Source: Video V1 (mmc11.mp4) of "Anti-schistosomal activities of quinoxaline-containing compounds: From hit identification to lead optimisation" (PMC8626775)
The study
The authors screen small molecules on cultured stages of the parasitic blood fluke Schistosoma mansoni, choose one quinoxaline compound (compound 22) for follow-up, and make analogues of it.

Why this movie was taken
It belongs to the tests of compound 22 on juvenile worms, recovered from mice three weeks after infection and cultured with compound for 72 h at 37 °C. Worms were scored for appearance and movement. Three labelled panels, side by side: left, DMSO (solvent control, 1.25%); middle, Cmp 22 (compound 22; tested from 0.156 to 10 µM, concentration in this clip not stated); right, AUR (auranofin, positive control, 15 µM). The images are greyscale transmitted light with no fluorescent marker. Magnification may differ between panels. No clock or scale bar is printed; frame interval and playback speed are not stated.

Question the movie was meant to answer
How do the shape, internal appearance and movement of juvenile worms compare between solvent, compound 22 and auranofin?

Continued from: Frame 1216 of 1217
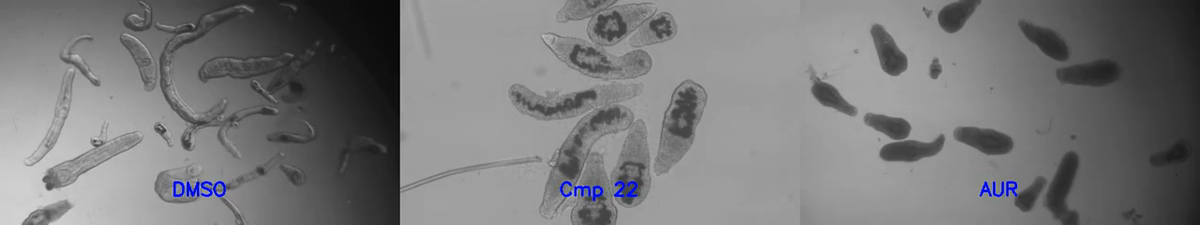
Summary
Juvenile schistosomes move hydrostatically. Circular muscle probably thins and extends the body, longitudinal muscle shortens and bends it, and the suckers can anchor it. The blind gut carries dark blood-derived pigment, which shows internal mixing without a stain. The movie has no clock, so times are frame numbers.

The DMSO worms reshaped themselves throughout, each on its own schedule and with pauses. The large worm coiled and retreated (130–148), straightened (148–190), bent into a J (190–259), swept into a U and then a loop (463–565), and later opened into a hook (667–736). The upper worm repeatedly extended and withdrew its thin end (334–610). The slender worm showed constrictions passing backward (610–667) that later smoothed. Gut pigment gathered, split and spread in small worms (1–259, 667–736). Bending continued to the end (1183–1216).

Compound 22 and auranofin worms already looked different at frame 1. Compound 22 worms made no control-like bends, but gut pigment moved slowly in several: a ring broke and rejoined (1–259), and a gut mass pinched into lobes and merged again (847–1120). One worm tilted its hind end by a few per cent of its width and largely returned (about 430–700). Auranofin worms did not change shape; one drifted slightly as a whole before about frame 300.

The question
The movie answers the comparison partly. The DMSO juveniles are mostly translucent, varied in shape and motile (compare frames 1, 259, 565, 847 and 1216). Compound 22 worms are mostly stout and tapered, with pale margins around broad, ragged gut pigment. Auranofin worms are compact and dark throughout, with the gut mostly hidden. Both treated groups keep nearly the same postures in those frames, so the contrast in body motility is clear.

Under compound 22 the reversible gut and posture changes favour deep paralysis over death in at least several worms; a few neighbours showed almost nothing. Auranofin worms could be dead, but their opacity would also hide gut movement. The movie does not show when the effects began or give potency, because the compound 22 concentration is unstated. It shows few worms, and magnification may differ, so relative size is unsafe.

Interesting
First, gut pigment still shifts in compound 22 worms whose body outline hardly moves (1–259, 847–1216). Gut muscle may be less affected than body-wall muscle. I am confident that the pigment moves, because nearby worms and debris stay still, but less sure that gut muscle drives it. Longer recording with a viability dye, a dose series and washout would test it. A compact control worm also spread its gut pigment with little body movement (667–736), so the gut may normally mix partly independently.

Second, the two treatments leave different bodies: ragged pigment in pale tissue under compound 22, and general darkening under auranofin. This could mean different routes of damage, with the gut involved under compound 22. I am confident of the difference but unsure of the cause, since illumination and retained blood could contribute. Matched imaging from dosing onward, with gut histology or electron microscopy, would help.

Third, suckers may anchor control movements. The worm with spaced gut pigment pivoted at a knob that is probably its ventral sucker (463–538), and in the slender worm constrictions began near its presumed ventral sucker (610–667). I am moderately sure of the pattern but less sure of attachment. Side-view imaging on adhesive and non-adhesive surfaces could test it.

